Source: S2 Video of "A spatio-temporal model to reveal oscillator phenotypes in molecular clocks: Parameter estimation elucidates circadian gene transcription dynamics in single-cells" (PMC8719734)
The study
The authors build a statistical model of a gene that represses its own transcription after a delay, and fit it to bioluminescence recordings of the circadian clock gene Cry1 in slices of mouse suprachiasmatic nucleus (SCN, the brain's master clock), to estimate how the clock behaves at each location in the tissue.

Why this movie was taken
It is raw data, the second of three biological replicates. An organotypic (cultured) bilateral SCN slice carrying a Cry1 luciferase reporter was recorded with an EM-CCD camera; brighter signal means more reporter. No drug or other treatment is mentioned. Single panel, 217 by 414 pixels, 288 frames. Exposure was 0.5 h per frame, over 5 to 6 days. No clock or scale bar; a neuron is about 8 by 8 pixels. The paper does not explain the green and grey display colours, the orientation, or how much of the bilateral slice is in view.

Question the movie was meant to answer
How does Cry1 reporter signal change over several days, and does its behaviour differ between locations in the slice?

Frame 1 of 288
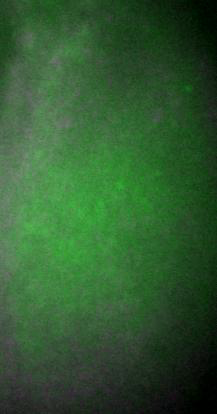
The slice holds SCN neurons and glia, each carrying a molecular clock. From other work, CLOCK and BMAL1 switch on the *Per* and *Cry* genes; after hours of transcription, translation and nuclear entry, PER and CRY proteins return to shut that drive off, and their degradation frees the genes for the next cycle of about 24 h. *Cry1* is thus both an output of the loop and one of its main repressors. Neurons keep one another in step through synapses and peptides such as VIP, so a healthy untreated slice should keep cycling for days. Luciferase light follows *Cry1* transcription with some lag and smoothing, because the enzyme must be made and then decay. The recording tests whether period, amplitude and timing differ from place to place.

At the start, the component most likely to be live luciferase is low throughout, so the cells hold little *Cry1* reporter. What there is lies mainly along the upper part of one flank, with less in the centre and least in the opposite flank. The broad central glow belongs to a second, unidentified component of the overlay, perhaps a fluorescence channel, and should not be read as *Cry1*. Only a few cell-sized bright points stand out; most cells blend together, as expected from scattered light in a thick slice. One frame cannot tell whether expression is rising or falling.

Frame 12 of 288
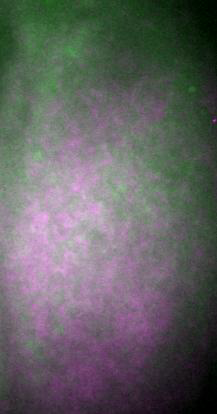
Over about 5.5 hours the SCN cells build up *Cry1* reporter, probably as CLOCK:BMAL1 escapes repression and the rising half of a cycle begins. Luciferase signal nearly triples in the centre, climbing most steeply near 4.5 hours. The other displayed component brightens by only about a tenth in the nucleus and turns down after about 4.5 hours while reporter still climbs, so it is neither fixed nor a copy of the luciferase.

The rise is not simultaneous. The upper margin of one flank is ahead from the first frame; the rest of that flank's upper part, the lower centre and the tissue below follow, then the centre, while the opposite flank's outer rim gains least. This fits a phase wave, with neurons coupled at staggered phases; in other SCN recordings dorsomedial cells often lead (PMC3666084), but orientation here is unknown. Cell-sized patches now emerge, suggesting neighbours differ in level or timing. Luciferin equilibration or a slow focus drift could contribute; a later fall and second rise would identify the clock.

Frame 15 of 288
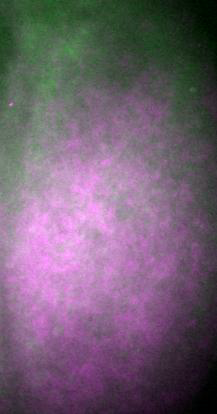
SCN cells keep raising *Cry1* reporter over these 1.5 hours, and the rise now includes most of the nucleus. The upper part of the brighter flank, the centre and the tissue below it are furthest along, and the opposite flank, which lagged before, is gaining signal. Those late cells are therefore not simply non-expressing, which supports staggered clock phases, although unequal amplitudes could also contribute. The upper end of the field changes little; its cells may be earlier in phase, weak in reporter, or outside the SCN.

Within the centre, several brighter patches and a few dim gaps roughly the size of cells persist while the tissue around them brightens. This suggests stable cell-to-cell differences in expression or cell placement, on top of a shared drive.

In other work, CLOCK:BMAL1 drives *Cry1*, but REV-ERB repressors hold the gene back, so it peaks later than *Per* genes; in SCN slices *Cry1*-luc peaks about 3 hours after *Per1*-luc (PMC3666084). Relief of that brake may add to this climb if the reporter carries the REV-ERB sites. No region of the nucleus is clearly falling yet, so self-repression by CRY1 is not yet apparent in the signal.

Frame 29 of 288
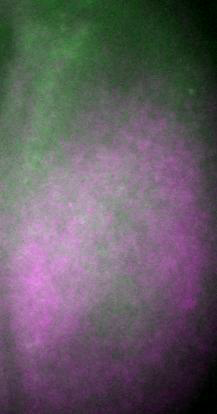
The SCN cells pass their first *Cry1* reporter peak and begin to fall, so repression is now showing in the signal. The centre peaks about 1.5 hours in and the brighter flank about an hour later, then light drops. The lower centre and upper inner margin dim early and the rest of the centre follows. By 7 hours the lower centre keeps about half its peak rise, the centre 60%, and the two flanks 70 to 80%, so they stand out as lateral bands. The opposite flank is still gaining while the centre starts to fade, then holds up comparatively well.

This opposite behaviour argues against luciferin loss or focus drift and supports local phase differences. PER:CRY complexes are probably blocking CLOCK:BMAL1, with returning REV-ERB perhaps adding to the brake. Because luciferase takes time to decay, transcription likely fell before the light did.

The wave does not simply run from flank to flank: the lower part of the brighter flank rose after the centre and now outlasts it, so it behaves as a later phase group of its own. A second cycle would test this.

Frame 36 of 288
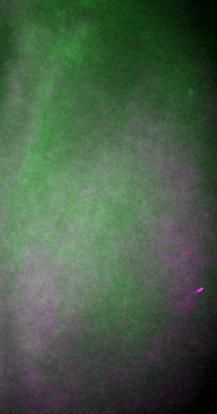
The SCN cells now bring *Cry1* reporter down throughout the nucleus, and over 3.5 hours the slice approaches its first trough. Transcription is probably held off by PER:CRY, with REV-ERB perhaps contributing, while existing reporter mRNA and luciferase decay. The brighter flank loses about half of what it still held within these few hours, so the luciferase must turn over fast enough to follow the cycle, though with a lag.

The decline keeps a spatial order. The lower centre is almost down, the centre keeps about a quarter of its peak rise, and the brighter flank fades from its upper part downward. The opposite flank, late to rise, keeps about 40% along its whole outer rim. That flank now looks late in both rise and fall, which supports a phase delay. One cell-sized patch low in the brighter flank outlasts its neighbours, perhaps a later or stronger local oscillator; the isolated single-frame flashes are probably cosmic-ray hits, not cells.

A fall everywhere could also include luciferin loss, so the next rise remains the key test.

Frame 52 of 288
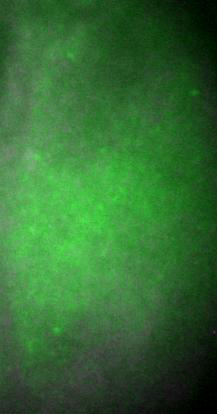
The SCN cells finish the fall and pass through their *Cry1* trough. The lower brighter flank still holds about a sixth of its peak rise at 2.5 hours, and the late opposite flank slightly less; both are down by about 4 to 4.5 hours, leaving a low phase in which PER:CRY repressors are probably being degraded. By about 8 hours a faint return has started in and below the lower centre and along the upper margin of the brighter flank, the regions that rose early before.

The other displayed component brightens through the centre and the brighter flank from about 3 hours, reaching the late rim last. New cell-sized points appear in it. The rise is strong within the nucleus and slight at the upper end of the field, so a uniform display rescaling cannot explain it. Particle hits fall mainly in the fading component, which supports that one as the half-hour luciferase exposure. The other may be a short-exposure fluorescence channel: if it reports neuronal calcium, a rise ahead of *Cry1* would match other SCN work (PMC3666084). The source does not identify it.

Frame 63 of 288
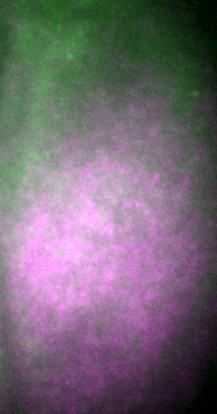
The SCN cells begin a second *Cry1* cycle, passing the test set earlier: reporter climbs from its trough over 5.5 hours, steepest near 3 hours in. The current stage comes about 24 hours after a similar climb, so the fall was not simply luciferin loss. PER:CRY repressors have probably decayed enough for CLOCK:BMAL1 to act, with REV-ERB release perhaps adding drive.

The spatial order repeats. The lower centre and the tissue below it are ahead at 2 to 3 hours, the centre and the upper brighter flank catch up by the end, the lower brighter flank trails them slightly, and the opposite flank's rim is furthest behind. This supports a stable phase difference. The upper end gains little, so it is probably weakly expressing or outside the SCN. Cell-sized patches re-emerge, consistent with many local oscillators.

The other component peaks about 1.5 to 2 hours in, then loses roughly half its rise within the nucleus as *Cry1* climbs. The tissue outside the nucleus does not follow in proportion, so this looks like a second, earlier rhythm rather than display rescaling; its identity is still unknown.

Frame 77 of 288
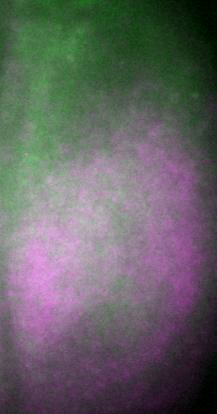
The SCN cells pass a second *Cry1* reporter peak and turn down again, with repression returning region by region. The lower centre peaks within the first hour or so and the centre about 1.5 hours in, while the brighter flank is strongest at about 2.5 to 3 hours, when the lower centre is already dimming. The opposite flank keeps gaining as the centre starts to fade, peaks near 3.5 to 4 hours, then declines slowly. By 7 hours the flanks keep about three quarters or more of their peak rise, the centre two thirds and the lower centre about half, so two lateral bands stand out.

The same two-band stage appeared about 24 hours earlier, and both peaks have a similar spacing. This supports a circadian period near 24 hours with stable phase differences, probably held by intercellular coupling while PER:CRY closes the loop locally. Luciferase decay alone cannot make one region rise as another falls.

The lower part of the brighter flank rose after the centre and peaks after it, so it is delayed too, though less than the opposite flank. The wave runs more from centre to both flanks. Whether the lasting flank signal also reflects a broader pulse is still open.

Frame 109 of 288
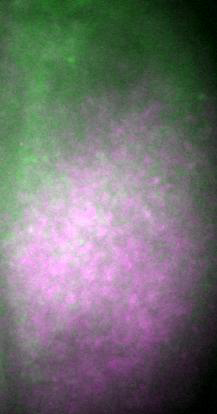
The SCN cells complete a second fall and begin a third *Cry1* cycle. The brighter flank is down to about half its peak rise at 2.5 hours and the late flank a little above that; both are low by 7 hours. Reporter stays near its trough from about 7 to 10.5 hours, probably until PER:CRY decays. It then returns to around 40% in the centre by 13.5 hours and climbs steeply to 16 hours, with cell-sized patches re-emerging. This climb comes about 23 to 23.5 hours after the last one, so the clock is still running without obvious damping.

The lower centre, first to dim at the last peak, is among the first to regain signal, while the late flank trails. Leading at both turns points mainly to an advanced phase rather than a shorter pulse.

During the trough the other component brightens for hours, gains cell-sized points, then extends toward the late flank; it peaks near 13 hours and falls while *Cry1* climbs. A rescaled fixed image cannot do this; a rhythmic fluorescent reporter ahead of *Cry1*, possibly calcium, is plausible but unidentified.

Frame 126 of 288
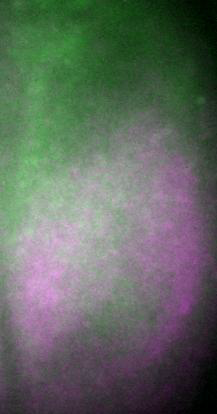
The SCN cells pass a third *Cry1* peak and turn down again over these 8.5 hours, as PER:CRY probably shuts CLOCK:BMAL1 off once more. Reporter is strongest in the centre and brighter flank about 1.5 to 3 hours in, but the lower centre is already dimming. The rest of the centre follows from about 4 hours, while the late flank holds its peak until about 4.5. By 8.5 hours the lower centre keeps half of its peak rise, the centre 63%, the lower brighter flank three quarters and the late rim 84%, leaving two lateral bands. This stage comes close to 24 hours after its last appearance, so period and regional order hold across three peaks, probably through coupling between neurons.

The two flanks persist for the same kind of reason, to different degrees. The late rim rises and falls about 1 to 1.5 hours after the centre, and the lower brighter flank up to an hour after it; pulse width is about 12 to 13 hours in both, as in the centre. The late rim only looks as strong as the brighter flank because little of the other component overlies it; its reporter light remains weaker. One cell-sized patch between centre and late flank peaks and fades over these hours, consistent with a local oscillator.

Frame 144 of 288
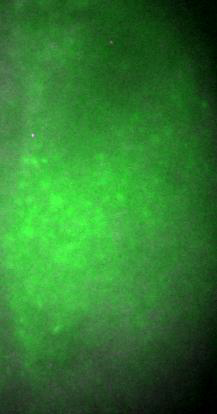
The SCN cells complete a third *Cry1* fall and enter another trough over these 9 hours. PER:CRY probably keeps transcription low while existing luciferase decays. By 3 hours the lower brighter flank is down to about 40% of its peak rise and the late rim to about half; by 6 hours about a tenth and a sixth remain, and by 7.5 almost nothing. That repeats the earlier order, so the late flank's delay has survived another cycle. At the very end a faint renewed rise may be starting in and below the lower centre.

Meanwhile the other component climbs again, for the third trough running. It gains first in the upper brighter flank and in and below the lower centre, then in the centre and lower flank, and last in the late rim, which is only half-way up when the others are two thirds or more. Cell-sized points intensify in place while the upper end barely changes, which argues against simple display rescaling. If this is a calcium reporter, which remains a guess, the neurons are probably entering their electrically active day phase; in other SCN slices calcium peaks with firing, about 5.5 hours before *Cry1*-luc (PMC3666084).

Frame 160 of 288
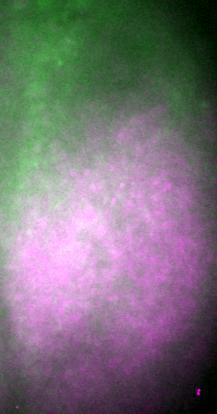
The SCN cells begin a fourth *Cry1* cycle, as PER:CRY repression probably lifts and CLOCK:BMAL1 regains its targets. Reporter returns in and below the lower centre after about 1.5 to 2.5 hours, strengthens there by 4, then spreads rapidly through the centre and brighter flank by 5.5 to 6.5. By 8 hours the late flank has filled in too. This climb again comes roughly a day after the last, so the early lower centre and the period persist without clear damping.

The late flank is not one uniform phase group: its lower inner part joins the early rise, while its outer rim lags, the upper part most.

The other component first extends into that late rim, peaks near 2.5 hours, then fades to half within about 3 to 3.5 hours more. That fade is almost simultaneous across the nucleus, whereas its rise ran in nearly the same regional order as the *Cry1* rise, lower centre early and late rim last. Matching order at onset supports a second rhythm running ahead in the same tissue; it then switches off together. Calcium remains a guess.

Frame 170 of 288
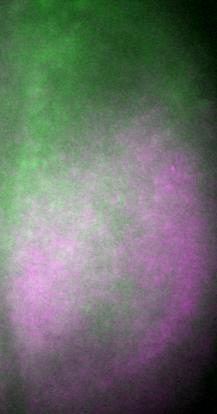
The SCN cells reach a fourth *Cry1* peak, within about an hour in the centre and brighter flank and about two hours in the late rim, and turn down over the rest of the interval, as PER:CRY probably closes off CLOCK:BMAL1 again. Reporter fades first in the lower centre, then from about 2.5 hours through the rest of the centre and the upper part of the brighter flank. By 5 hours the lower brighter flank keeps about 85% of its peak rise and the late rim 95%, against 70% in the centre, leaving two lateral bands. That stage returns about 23 hours after its last appearance.

The late flank now shows why one phase label was too simple. Its lower inner tissue, which rose early, also dims early, while its outer rim, including the slow upper part, keeps its signal. Matching order at rise and fall favours a graded inside-to-outside delay, probably held by coupling. A few cell-sized patches in the centre outlast their neighbours by an hour or two, suggesting local differences in phase or amplitude.

The other component shows through the dimming gaps, but it stays at a flat low level here, so this is unmasking rather than a new rise.

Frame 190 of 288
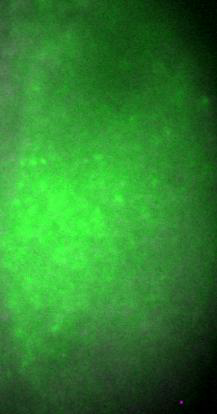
The SCN cells complete their fourth *Cry1* fall and settle into another trough, with PER:CRY probably holding transcription off while leftover luciferase decays. The lower brighter flank is down to half its peak rise by about 3.5 hours and a fifth by 6.5, while the late outer rim still holds about 45% at 5 hours and a quarter at 6.5; by 8.5 to 10 hours both are empty. This trough comes about 24 hours after the last, so period and order of decline still hold. The upper rim, slowest to rise, is also the last to fade, by about half an hour after the lower rim, so its lag is a delay rather than a weaker or shorter pulse.

The other component climbs in a fourth trough, upper brighter flank first, then the centre and lower flank, and the late rim last. It keeps climbing after *Cry1* is nearly gone, so unmasking cannot explain it. Cell-sized points sharpen, then some merge as their neighbours brighten, as if individual cells join at slightly different times. Neuronal calcium remains a guess.

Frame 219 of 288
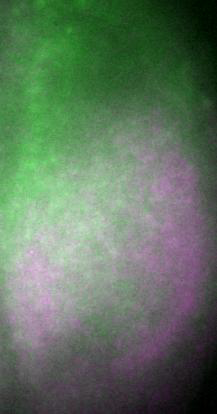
The SCN cells run a fifth *Cry1* cycle from trough past peak in 14.5 hours, as CLOCK:BMAL1 probably regains and then again loses access to its targets. Reporter returns in and below the lower centre by 2.5 hours, spreads there and toward the lower inner late flank by 5, and fills the nucleus by 7.5. It is strongest near 9.5 hours, then the lower centre dims first. By 14.5 hours the brighter flank still keeps about 70% of its peak rise and the late rim about 84%, against 63% in the centre and 54% in the lower centre. The two-band stage recurs about 23 to 24 hours after the last, so period and regional order survive a fifth cycle, probably through coupling. The peak is slightly lower than the fourth.

Bright central patches stay in place from 7.5 to 9.5 hours before fading, and a dim gap low in the centre persists, suggesting stable local differences in expression or cell placement.

The other component is strongest near 3 to 4 hours, leading *Cry1* by roughly 5 to 7 hours. Neuronal calcium in other SCN slices leads *Cry1*-luc by about 5.5 hours (PMC3666084), so the timing fits, though order alone shows neither its identity nor that it drives *Cry1*.

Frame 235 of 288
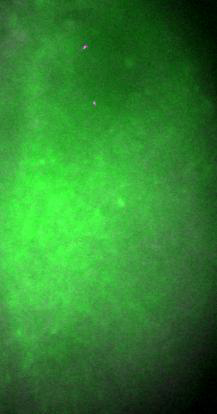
The SCN cells complete their fifth *Cry1* fall within these 8 hours and return to trough, as PER:CRY probably keeps CLOCK:BMAL1 inactive while existing mRNA and luciferase decay. The lower brighter flank falls to half its peak rise by about 2.5 hours and 15% by 6.5, while the late rim still holds about 45% at 4 hours and a fifth at 6.5. That rim reaches half-fall about 24 hours after it last did, so the lag and the period still hold, without any drug or outside cue visible to reset them.

The other component rises again in this trough, from the upper brighter flank into the centre and then the lower flank. One cell-sized point appears there by 4 hours and several by 5.5 to 6.5, before the surrounding tissue brightens strongly by 8. Single cells may thus switch on ahead of their neighbours. I described such points as merging, but some may instead fade; one near the centre persists, while others can no longer be told apart. If this is calcium, still a guess, the network is entering its active phase before *Cry1* returns.

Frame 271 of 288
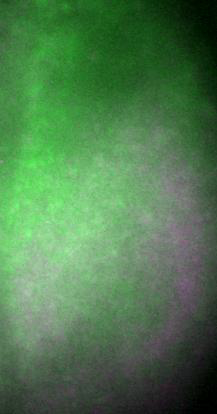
The SCN cells complete a sixth *Cry1* cycle from trough through peak to decline in 18 hours, as PER:CRY repression probably lifts and then returns. Reporter is clear in and below the lower centre by 4 hours, fills the nucleus in cell-sized patches by 9, and peaks between about 9 hours in the lower centre and 12 in the late rim. By 14 hours the centre keeps about 70% of its usual rise and the flanks 83 to 93%, the two-band stage again, about 24 hours after the last. By 18 hours the lower brighter flank is at about half and the late rim at 60 to 65%. Six peaks in the same regional order imply a period just under 24 hours with coupling still intact, although peak-to-trough height is now about a fifth below that of the third cycle.

The other component is strongest near 4 to 5 hours, though the display saturates in the centre, and spreads to the late flank, roughly 5 to 7 hours before the *Cry1* peak. One cell-sized point there brightens by 3 hours and persists at 6, whereas the earlier point near the centre loses prominence, suggesting neurons activate in sequence from the centre outward. Its prominence in the upper brighter flank by 18 hours is unmasking, since its level is still flat. Calcium remains a guess.

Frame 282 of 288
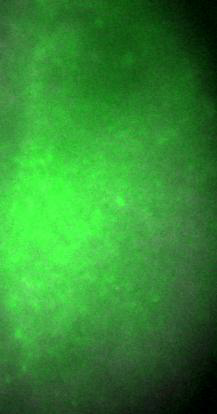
The SCN cells bring their sixth *Cry1* fall close to trough over 5.5 hours, as PER:CRY probably keeps CLOCK:BMAL1 off while existing mRNA and luciferase decay. The lower brighter flank is down to about a quarter of its usual rise by 3 hours and a tenth by 5.5. The late outer rim still holds a third or more at 3 hours and a fifth to a quarter at 4.5, so its lag holds to the end. This stage returns roughly a day after the last; the order has not changed, though the peak it falls from was the lowest of the six.

The other component rises again from about 3 hours: the brighter flank and centre intensify well beyond what unmasking would give, and the lower flank follows by 5.5 hours. One cell-sized point in the flank stands out by 1 hour, then blends into its brightening neighbours. Another, between centre and late flank, emerges near 3.5 hours and strengthens, consistent with cells activating at staggered times. Display saturation begins to hide individual flank cells, so their merging does not show synchrony. Calcium remains a guess.

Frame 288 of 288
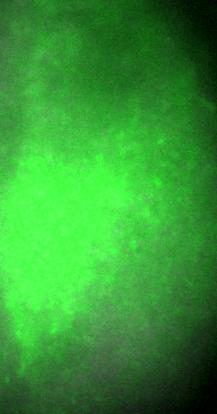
The SCN cells end the recording at the sixth *Cry1* trough. Over these 3 hours the late rim loses most of its remaining reporter, and a faint signal returns in and below the lower centre and in the late flank's lower inner tissue over the last hour or two. Reporter returned there first in earlier cycles, so a seventh rise is probably beginning as PER:CRY repression lifts, though it is too weak to confirm.

The other component spreads from the brighter flank through the centre toward the late flank. The cell-sized point between them blends into its brightening neighbours by about 1.5 hours. Another, farther out, sharpens from 1 to 1.5 hours, and a lower one emerges after 2, which supports staggered activation progressing outward. Calcium remains a guess.

Across six days, *Cry1* cycles at about 23.7 hours. Its amplitude grows slightly to the third cycle and then falls by about a fifth by the sixth, while the order stays the same: lower centre early, late flank's outer rim last. Pulse width is close to 12 hours almost everywhere, so the offsets are mainly phase differences, which coupling probably maintains.

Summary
The SCN slice acts as many coupled clocks. From other work, CLOCK:BMAL1 drives *Cry1*, PER:CRY complexes later shut it off, and REV-ERB shapes the delay. I take the rhythmic component carrying most of the single-frame particle hits to be luciferase; the source does not confirm this. On that reading, *Cry1* reporter peaked six times, near 9.5, 33, 56.5, 80.5, 104 and 128 h, rising over about 10 h and falling over 13.5, with a period of about 23.7 h. Peak-to-trough height grew slightly to the third cycle and then fell by about a fifth. In each cycle the lower centre rose early and faded first, the lower brighter flank ran up to an hour behind the centre, and the late flank's outer rim ran 1 to 2 h behind, rising and fading last. At 143.5 h the nucleus was again near trough, with a faint return in and below the lower centre. Luciferin loss cannot explain repeated recovery or opposite changes in neighbouring regions. Intercellular coupling probably preserves this order, though no manipulation tested it. A second, unidentified component rose in the same tissue during each *Cry1* trough.

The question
Cry1* reporter oscillates over six cycles of just under 24 h, and its behaviour differs by location. The movie answers the first part clearly: troughs near frames 47, 95, 142, 190 and 237, and recurring two-band stages near frames 29, 77, 126, 173, 219 and 263. For the second, timing differs most reproducibly, by about 3 h between the earliest and latest tissue. Frames 126 and 219 show the lower centre at about half its peak rise while both flanks keep more. Brightness also differs: the centre and brighter flank are strongest and the late rim weaker, though cell density and slice thickness could contribute. Period hardly differs (within a few tenths of an hour), and pulse width is close to 12 h almost everywhere, slightly shorter in and near the lower centre. The other two replicates have similar periods (23.4 to 23.7 h), widths and spread of phase, with different maps. Repression delay itself still needs the fitted model.

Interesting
1. The second component peaks roughly 5 to 7 h before *Cry1*, with a short peak and a long low phase. In other SCN slices neuronal calcium has that waveform and leads *Cry1*-luc by about 5.5 h (PMC3666084), so it could report calcium and the active phase of the cells. Its rise follows the same regional order as *Cry1*, but its fall is almost simultaneous, as if cells start in sequence and stop together. I am fairly sure of its rhythm, unsure of its identity. Knowing the reporter would settle it; blocking firing with tetrodotoxin would test its dependence on electrical activity.

2. That component grows cycle by cycle, in both its low level and its peaks, while *Cry1* amplitude slips after the third cycle. The same growth occurs in the other two replicates. A sensor accumulating after viral delivery could explain this more simply than changing physiology. Confidence in the growth is good, though saturation hides part of the last two peaks. Unscaled intensities and a constitutive fluorophore control would test the cause.

3. The flanks outlast the centre because they run late, not because they stay on longer. The late flank is graded, with its inner tissue ahead of its rim; the lower brighter flank has a smaller delay. Both keep a pulse of 12 to 13 h, and the lower centre is the early, slightly briefer region. This could reflect distinct cell groups. The delays are secure, the small width difference less so. AVP and VIP staining with VIP receptor blockade would test it.

